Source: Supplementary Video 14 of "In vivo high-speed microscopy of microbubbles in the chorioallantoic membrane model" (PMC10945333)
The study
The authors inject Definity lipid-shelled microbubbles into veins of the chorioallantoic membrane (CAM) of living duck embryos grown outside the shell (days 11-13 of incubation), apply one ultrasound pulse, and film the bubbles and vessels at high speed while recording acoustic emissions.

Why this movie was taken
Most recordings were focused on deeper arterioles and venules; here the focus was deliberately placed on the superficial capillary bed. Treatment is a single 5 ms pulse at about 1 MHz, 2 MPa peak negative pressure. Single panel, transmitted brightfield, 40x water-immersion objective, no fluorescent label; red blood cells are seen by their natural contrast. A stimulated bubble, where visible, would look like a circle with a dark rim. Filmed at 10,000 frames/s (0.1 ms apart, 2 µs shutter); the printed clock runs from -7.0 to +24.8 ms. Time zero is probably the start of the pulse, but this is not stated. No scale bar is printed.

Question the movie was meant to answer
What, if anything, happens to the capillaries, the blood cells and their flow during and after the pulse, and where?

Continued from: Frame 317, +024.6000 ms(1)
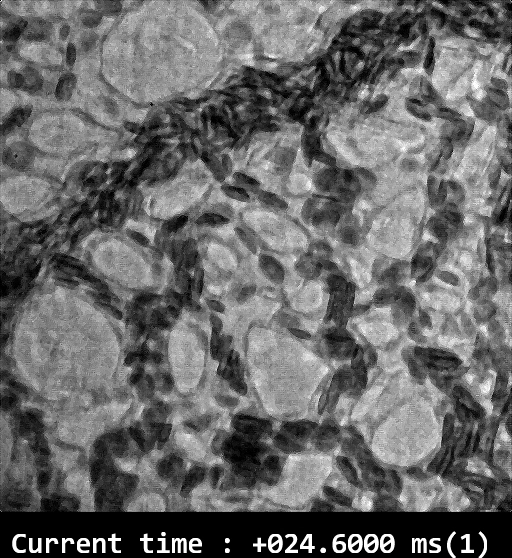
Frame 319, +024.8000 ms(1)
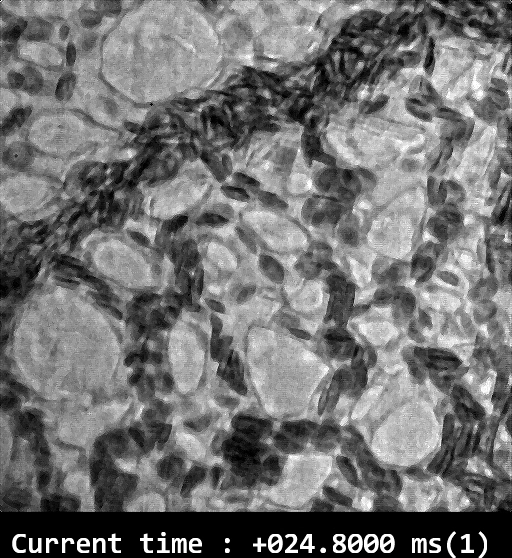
The capillary bed shows no resolvable change over these last 0.2 ms. The stepped cells above the large lower-left island, the paired cells beside it and the hooked cluster below keep their positions and outlines, and the island margins stay put. The left-hand flow may well continue, since at about 1 mm/s it would carry a cell only 0.2 µm.

The recording therefore ends, nearly 20 ms after the pulse probably ended, with most of the plexus structurally intact but one site altered. Where the bubble activated at clock zero, a dense pile of red cells remains beside a small island that has kept its changed shape, and the cross-channel is packed. Individual cells elsewhere look whole. The venule and left-hand capillaries have not regained their original direction. Bubble activity with local blood leakage best explains this sequence, but brightfield shows neither the wall nor plasma, so cells stacked in a damaged or obstructed lumen remain possible. Endothelial injury beyond this site and slower effects would go undetected here.

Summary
The chorioallantoic capillary plexus is the duck embryo's respiratory surface: nucleated red cells pass through narrow channels around pale tissue islands, beside a wider vessel packed with blood. Before the pulse the wider vessel ran at about 0.6 mm/s (assuming 12 µm cells) away from its end nearest the large lower-left island, and cells in several capillaries crept toward it at roughly 0.15 mm/s, so it was probably a small venule draining them. At clock zero a bubble activated in the cross-channel between the large angular island and the small island below it. Within 0.4 ms it, or a succession of bubbles, travelled across the lower-right island and out of view, reshaping islands on the way. The venule first surged in its original direction at 3-4 mm/s, halted near +3 ms, then ran backward at a little over 1 mm/s to the end. From about +1 ms the left-hand capillaries also ran backward, at about 1.5 mm/s, slowing to about 1 mm/s. Blood converged on the bubble site, where a dense pile of red cells grew to about two and a half times its pre-pulse area by +5.0 ms. The field-wide blur began at zero and vanished in one frame at +5.0 ms, fitting a 0-5 ms pulse and a largely optical cause.

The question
Largely answered. A bubble activates inside the capillary bed (0.0 to +0.4 ms), and blood flow reverses in the venule and neighbouring capillaries and stays reversed (+3.0 to +24.8 ms). Convergence from several channels on one growing pile of cells, without a visible outlet (+1.5 to +24.8 ms), indicates probable blood leakage there. This agrees with the authors' caption, which describes bubble activation in a capillary, sustained flow reversal and blood leakage. In brain slices, driven bubbles can likewise cross vessel walls (PMC11798480). The immediate onset makes the bubble the likely cause, though there is no bubble-free pulse of this bed for comparison. The wall itself is not resolved, so cells stacked in a damaged or blocked lumen cannot be excluded. Subtle endothelial injury, plasma leakage and later effects cannot be assessed.

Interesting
1. Red cells fill the cross-channel, which was sparsely occupied before the pulse and partly emptied just after it (+0.5, +18.0, +24.8 ms), and press on the dense pile at its end. The small island loses its side facing that pile. The channel gap itself does not clearly widen, so packing, rather than dilation, dominates. The packing is clear; a leak is the likely sink. A fluorescent plasma tracer would test it.

2. The venule surges forward before reversing. Bubble expansion may first push blood outward, and the damaged site may then draw it back. I am confident of the sequence (0.0, +3.0, +5.0 ms), less of the mechanism. A group of cells lying across the vessel's axis was already present at -7.0 ms; it is carried backward and forms a whorl by +24.8 ms. Pressure or velocity mapping at several depths would help.

3. Neighbouring paths differ persistently: left-hand columns run backward at 1-1.5 mm/s, while the right-hand files drift the same way at only about 0.2 mm/s. Distance from the sink, resistance or contractile control could differ. The contrast is fairly certain, the mechanism a guess. Longer recordings and bubble-free pulses would separate these.

